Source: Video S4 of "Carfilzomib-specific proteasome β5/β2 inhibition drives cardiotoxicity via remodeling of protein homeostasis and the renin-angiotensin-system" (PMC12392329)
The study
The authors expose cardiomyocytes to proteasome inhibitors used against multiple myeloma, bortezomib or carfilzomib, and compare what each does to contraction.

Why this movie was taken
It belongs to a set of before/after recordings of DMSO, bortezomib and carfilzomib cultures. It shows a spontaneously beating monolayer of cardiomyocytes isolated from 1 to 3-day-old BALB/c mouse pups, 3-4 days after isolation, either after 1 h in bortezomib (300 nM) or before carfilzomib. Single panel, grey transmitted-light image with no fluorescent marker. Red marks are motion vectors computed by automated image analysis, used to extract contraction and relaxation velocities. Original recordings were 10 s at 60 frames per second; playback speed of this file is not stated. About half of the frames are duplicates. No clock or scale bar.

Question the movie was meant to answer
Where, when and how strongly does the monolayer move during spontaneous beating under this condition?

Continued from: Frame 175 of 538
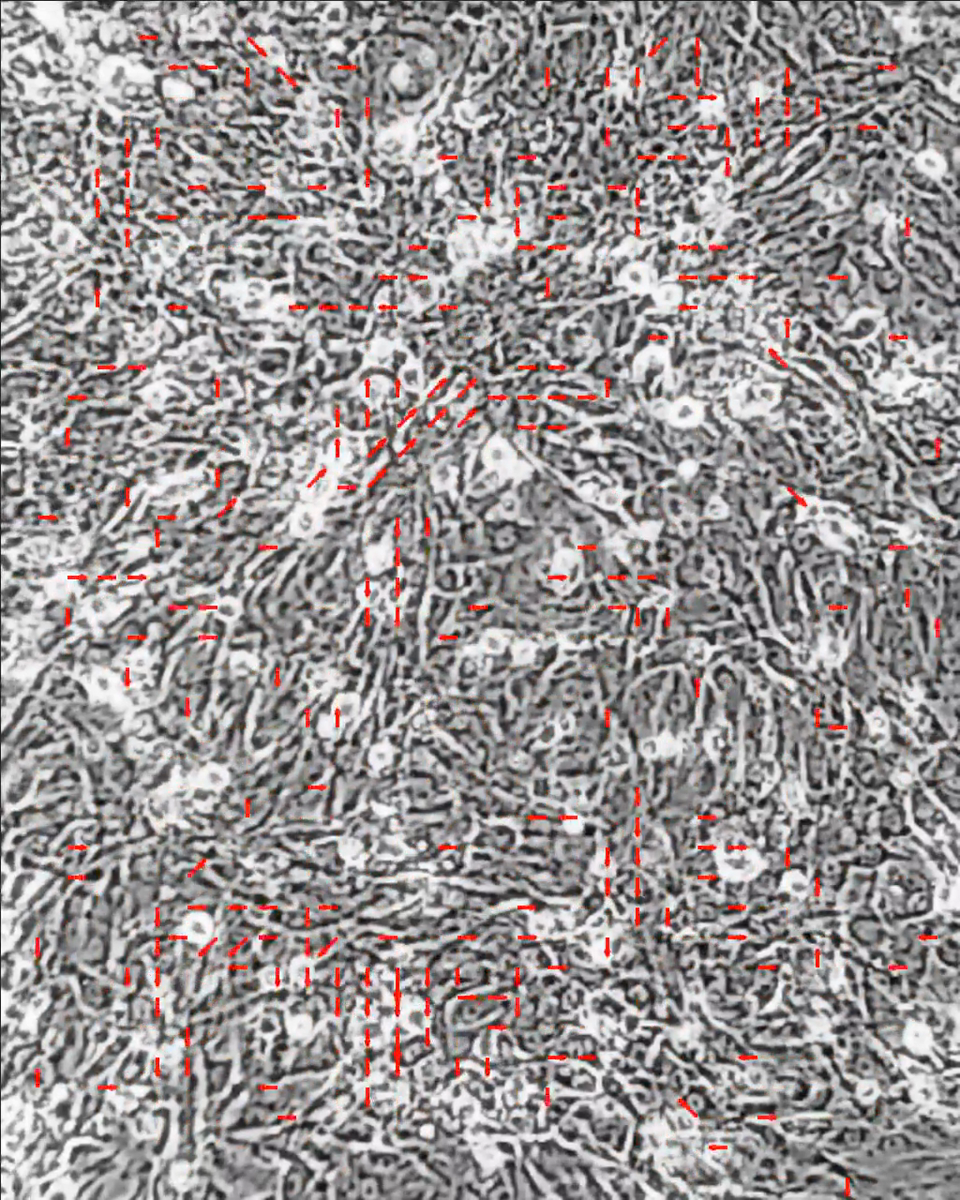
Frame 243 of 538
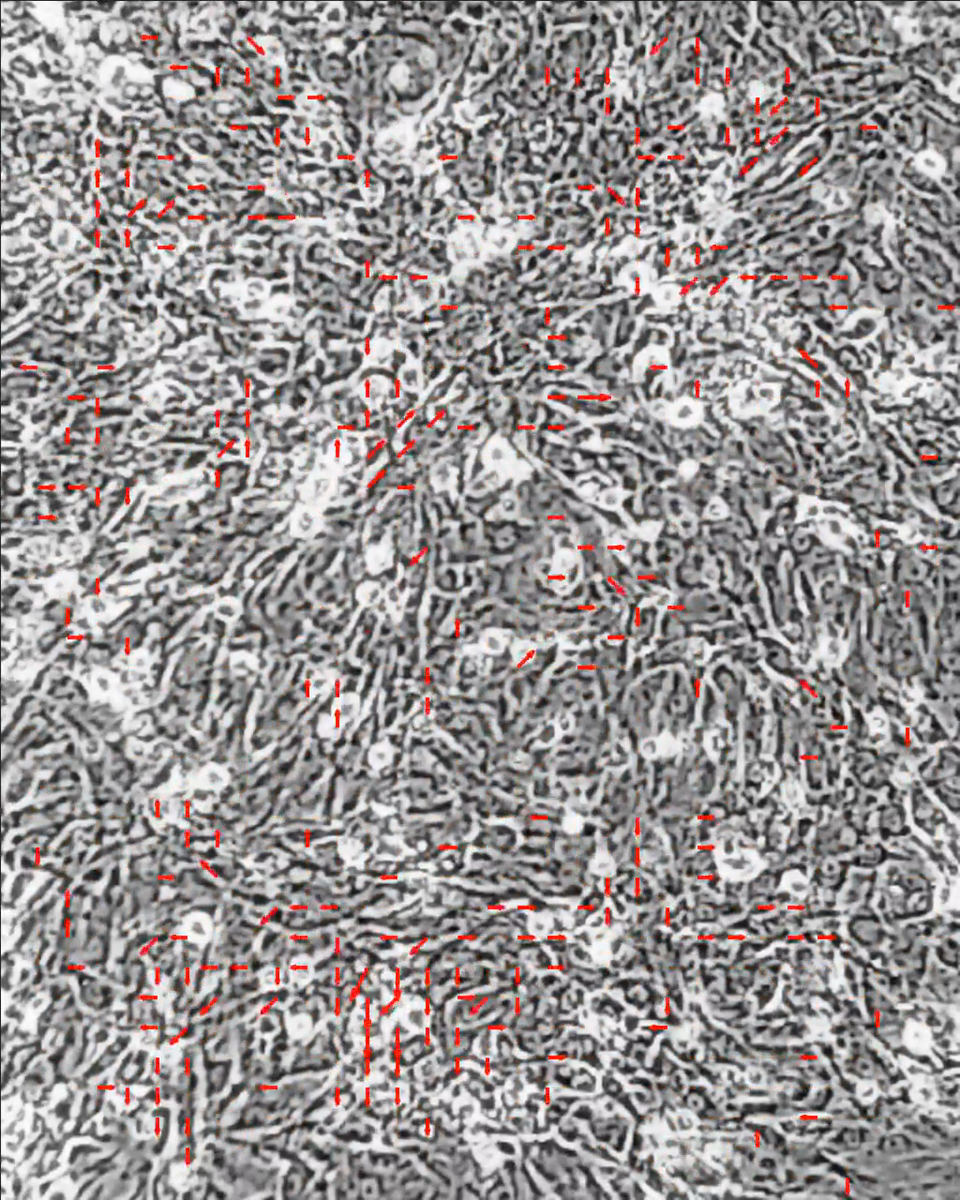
The monolayer completes the old relaxation, beats three times in full and is now relaxing from a fourth contraction. As each recoil ends, motion shrinks to scattered groups, chiefly cells at the lower-left margin, the oblique bundle and some upper-left cells, before the sheet rests. Almost the whole sheet then contracts, with the lower patch moving upward, and recoils downward while the oblique bundle slides. The lower-left margin is among the last to return in every beat, nearly three frames after the lower patch, which strengthens the idea that fixed local mechanics, or slower calcium clearance there, set the order.

Each contraction starts in the lower patch, but upper-left and left-edge cells move with it while most of the sheet is still. Separate early sites weaken the case for a pacemaker in that patch. The left edge reaches half its displacement about half a frame before the patch, so excitation may enter from that side and spread within a frame or two.

Matching relaxation patterns recur about every 17 frames, so the rhythm looks regular. Unknown playback speed and the unpaired recording leave beat rate and drug effect open.

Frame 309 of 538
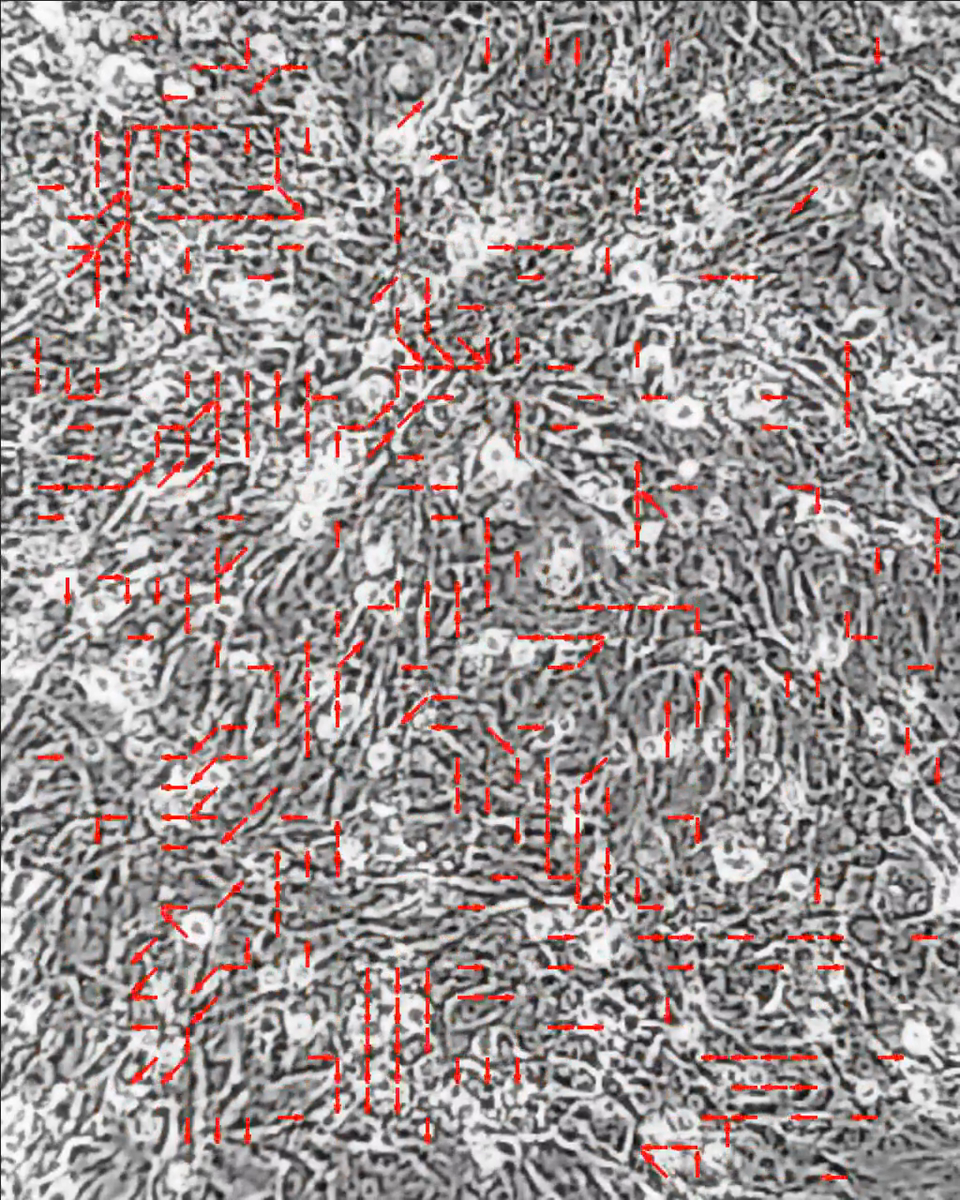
The monolayer beats four more times and is again early in relaxation: the dense lower patch and the lower central cells move downward, and left-hand cells move broadly. Each beat runs through near-complete diastolic rest, contraction with the lower patch moving upward, a brief turnaround and recoil. Calcium release and reuptake probably still drive this alternation.

A beat still lasts about 17 frames. Within it, shortening occupies only some four frames, recoil six or more, and near-rest most of the remainder. The four contractions displace the tissue by almost the same amount, differing by only a few per cent, so there is no sign of alternating strong and weak beats.

That regularity suggests stable pacemaking and coupling, and the sheet's return to diastolic rest argues against sustained contracture. Neither identifies the drug condition, and absolute rate remains unknown.

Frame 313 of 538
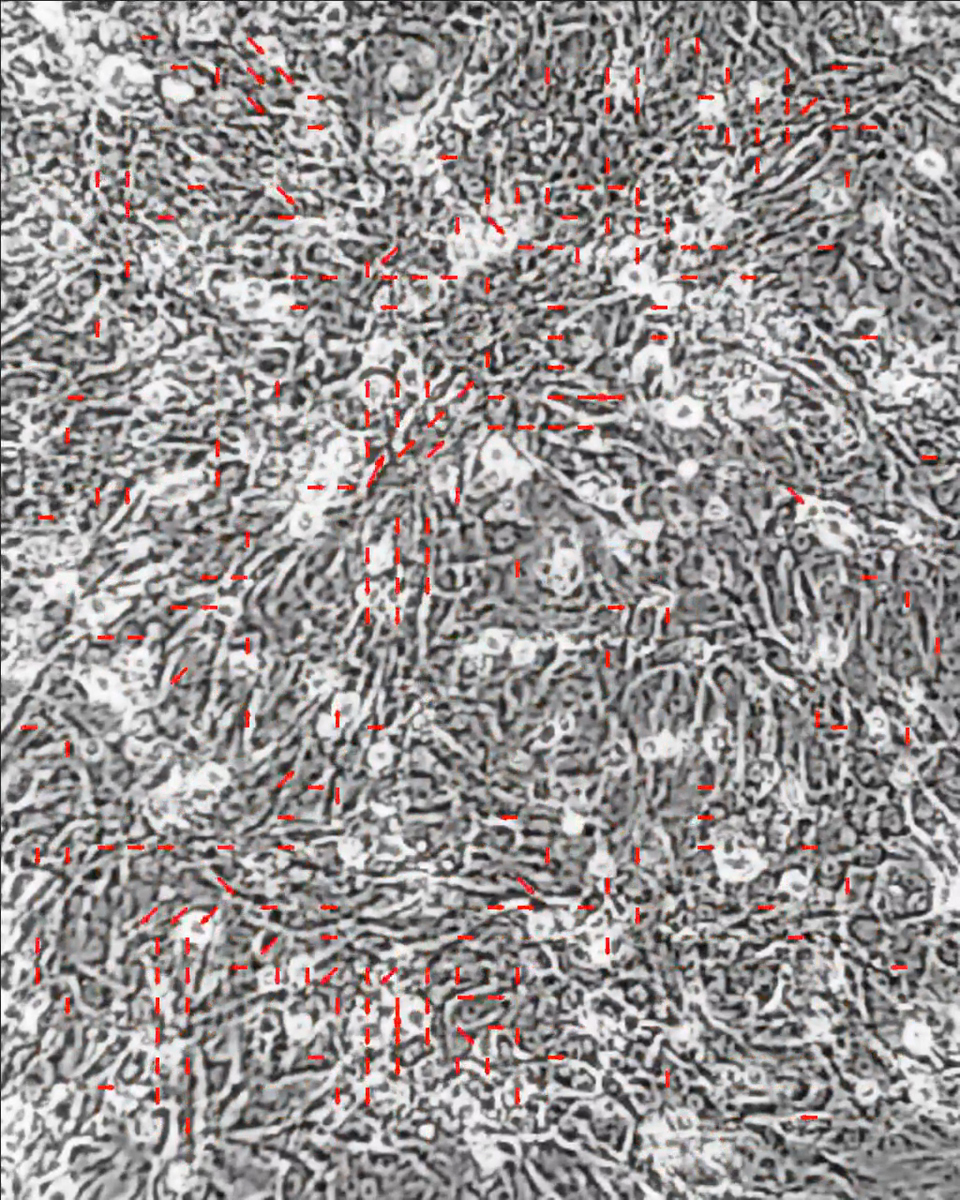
The monolayer goes from early into late relaxation, repeating the regional handover seen around frames 73 and 175. The left-hand and lower-right cells, which recoiled broadly at first, go mostly quiet. The dense lower patch keeps moving downward, and a strip of cells to its left swings into the same direction. The oblique bundle goes on sliding along its axis, and the cells just beneath it stop moving upward and reverse only near the end, after the left has begun to settle. The upper-right cluster joins in late.

A reversal that waits for its neighbours to settle fits passive redistribution of tension: as myosin detaches in one region, still-loaded cells probably pull the shared junctions back. Slower SERCA reuptake in the late movers would look similar.

Matching stages at frames 73, 175, 243 and now fit a beat of roughly 17 frames, so rhythm and relaxation order both appear stable. The abrupt early shortening of the vectors may be a scaling change, so it does not measure relaxation velocity.

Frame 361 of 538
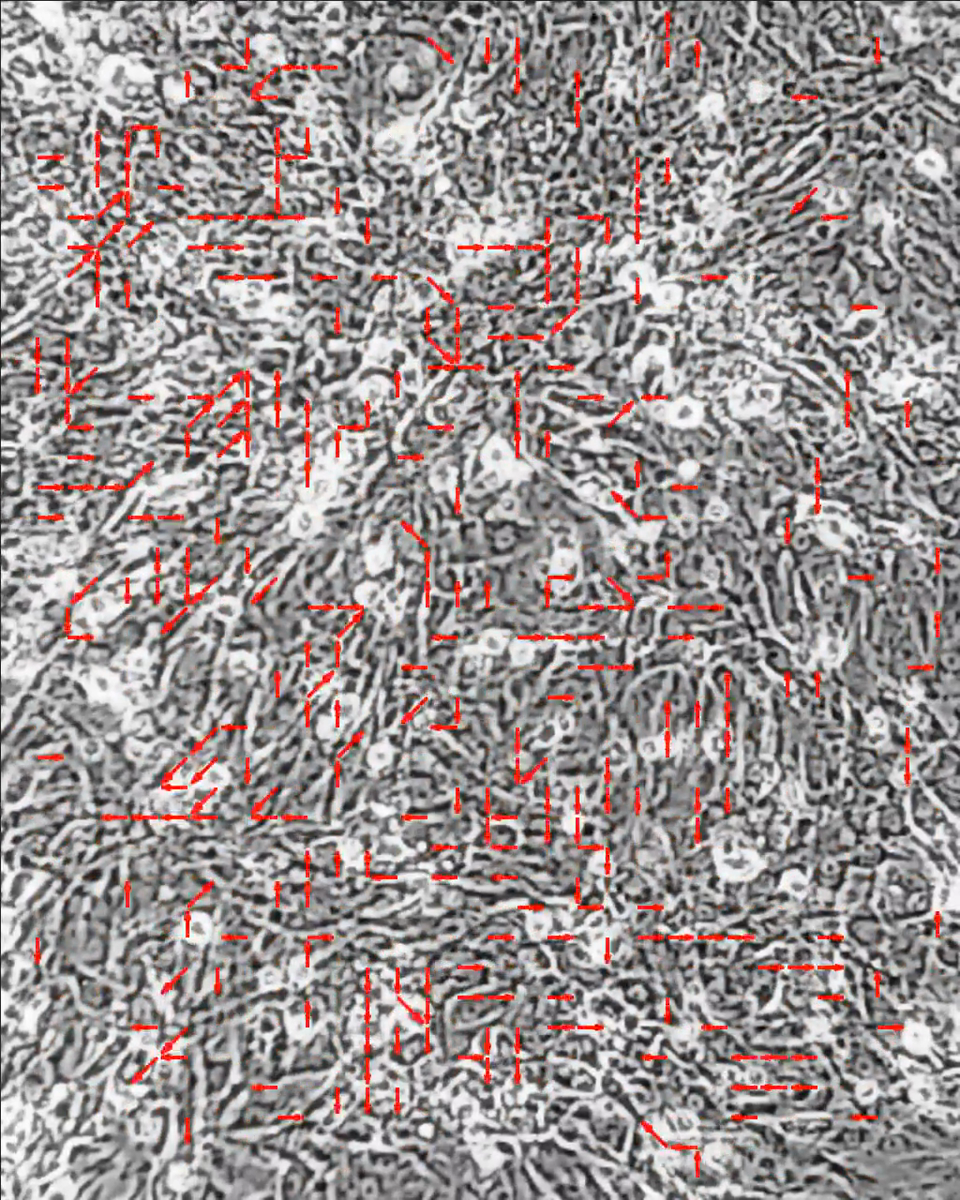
The monolayer goes through three more beats, and contraction has a regional order too. Each contraction starts when only the lower patch and the upper-left and left-edge cells move; a frame later the motion is widespread, with the lower patch moving upward, and recoil follows. By now the latest contraction is over: the patch and lower central cells move downward again and left-hand cells recoil broadly, while the oblique bundle has barely begun to slide. Active shortening takes about four frames of a 17-frame beat, well under half, as expected when calcium is released faster than SERCA removes it.

Put in order, left-edge cells reach half their shortening about half a frame ahead of the sheet and the lower-right cells about one frame behind it. Left-edge cells are half relaxed some one and a half frames before the lower patch, so earlier activation can explain only part of their early recoil. The lower-right cells, late to start, also relax early. Local tension, stiffness or calcium clearance must therefore help set the order of relaxation.

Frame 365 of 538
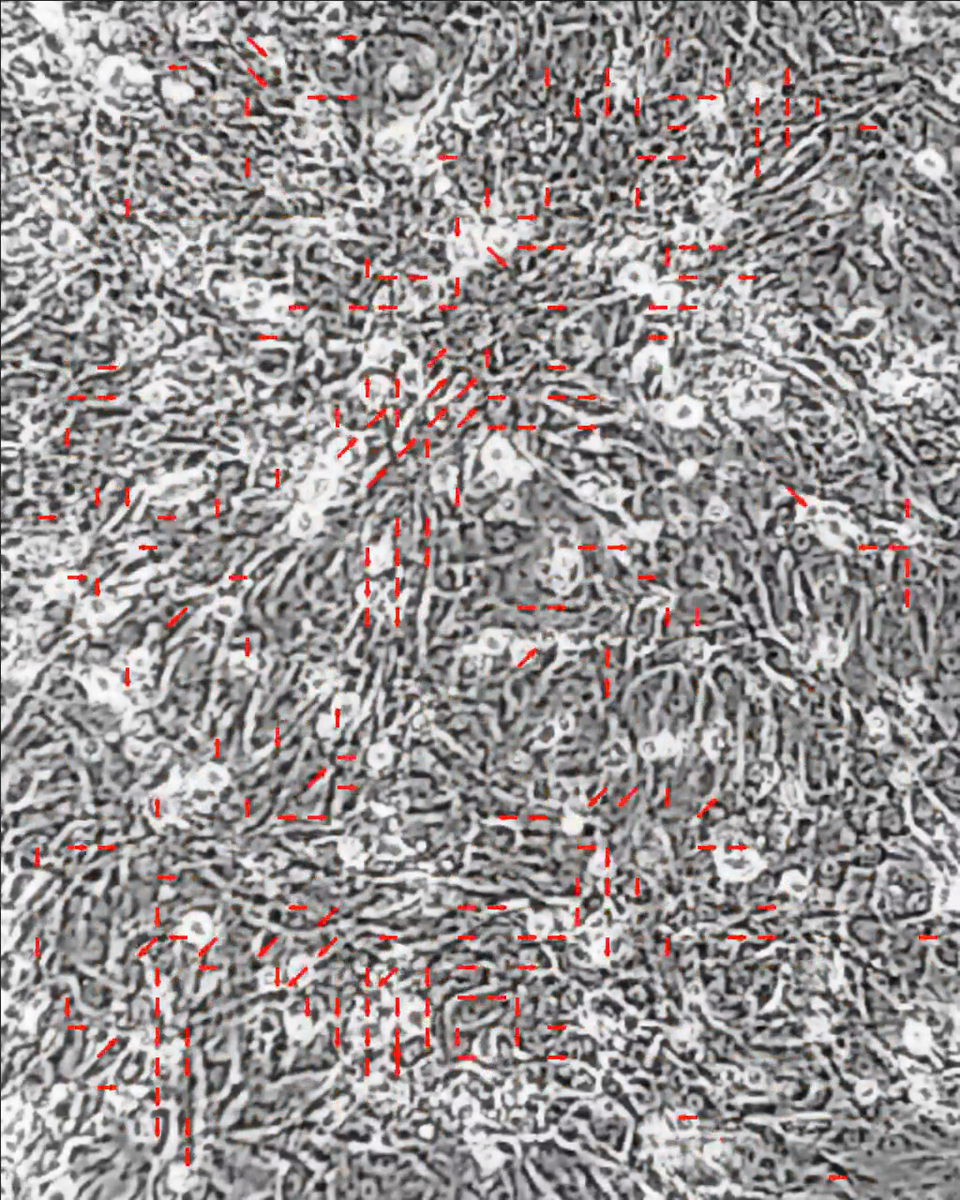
The monolayer passes from early into late relaxation, with the regional handover seen before. Lower-right cells settle first, while upper-left cells keep recoiling almost to the end and then go nearly quiet. The dense lower patch moves downward throughout, fastest late on, and cells to its left join it. The oblique bundle slides progressively more, cells just beneath it reverse from upward to downward, and the upper-right cluster joins late.

Start order therefore does not set finish order: cells toward the upper left began the last contraction early, yet outlast the lower-right ones. That weakens the early-activation explanation and favours local differences in tension, stiffness or calcium clearance, probably with still-loaded cells pulling on relaxing neighbours through their junctions.

This stage also fell at frames 73, 175 and 313, spacings that are close to multiples of 17 frames. Sequence and rhythm stay stable, which still does not reveal the drug condition.

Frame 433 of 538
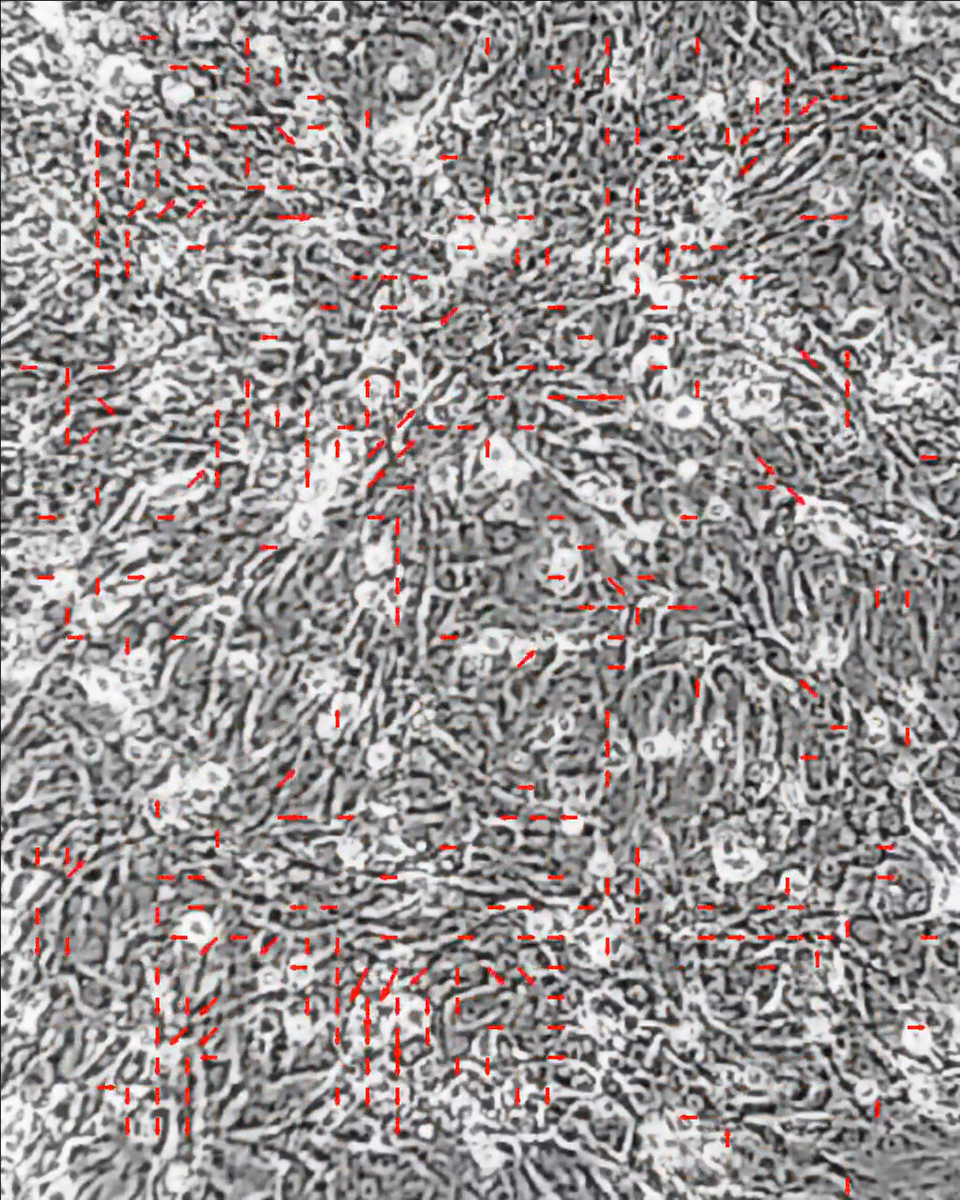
The monolayer completes four more beats and is now midway through relaxation: the lower patch moves downward and upper-left cells still recoil, while the oblique bundle slides only weakly. In between, it returns nearly to rest before each contraction.

Contraction onset again involves the lower patch, moving upward, plus cells at the upper-left margin and left edge. In the very next frame motion covers most of the sheet, sparsest on the right, and one frame later it is everywhere. Such quick recruitment, always from left to right, fits gap-junction conduction better than slow mechanical dragging.

The lower patch starts early and recoils prominently now, but it reaches half its displacement no sooner than the sheet as a whole, so its large excursion probably just crosses the detection threshold first. The left edge and upper-left margin move less far than the patch and still lead by about half a frame, which suggests excitation arrives from that side.

Beats stay about 17 frames apart. Nothing suggests faltering rhythm or incomplete relaxation, although the drug condition remains unknown.

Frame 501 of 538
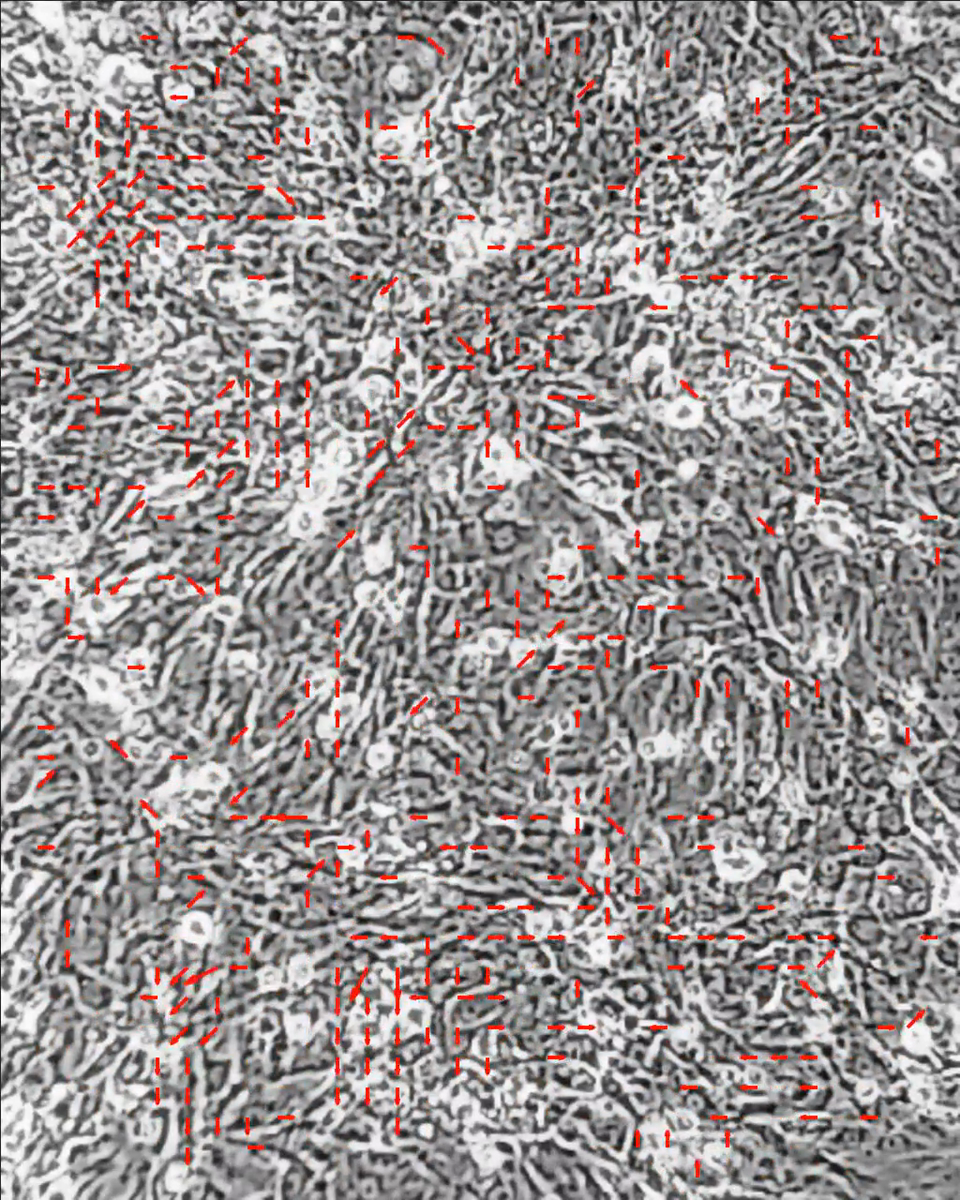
The monolayer completes four more beats and is again in relaxation, slightly earlier than in the previous frame: the lower patch moves downward, and upper-left and left-hand cells recoil more broadly, while the oblique bundle slides only locally. Before each contraction the sheet becomes almost motionless, showing that diastolic rest remains intact, probably because calcium is cleared and cross-bridges release before the next action potential.

At each peak of shortening the cells pass through scattered, mixed motion. This is the turnaround: some regions, such as the left edge, have already begun to recoil while others are still being drawn in.

The beats remain about 17 frames apart and nearly equal in displacement, so neither the timing nor the extent of contraction is drifting. Sustained rhythm and return to rest still do not identify treatment.

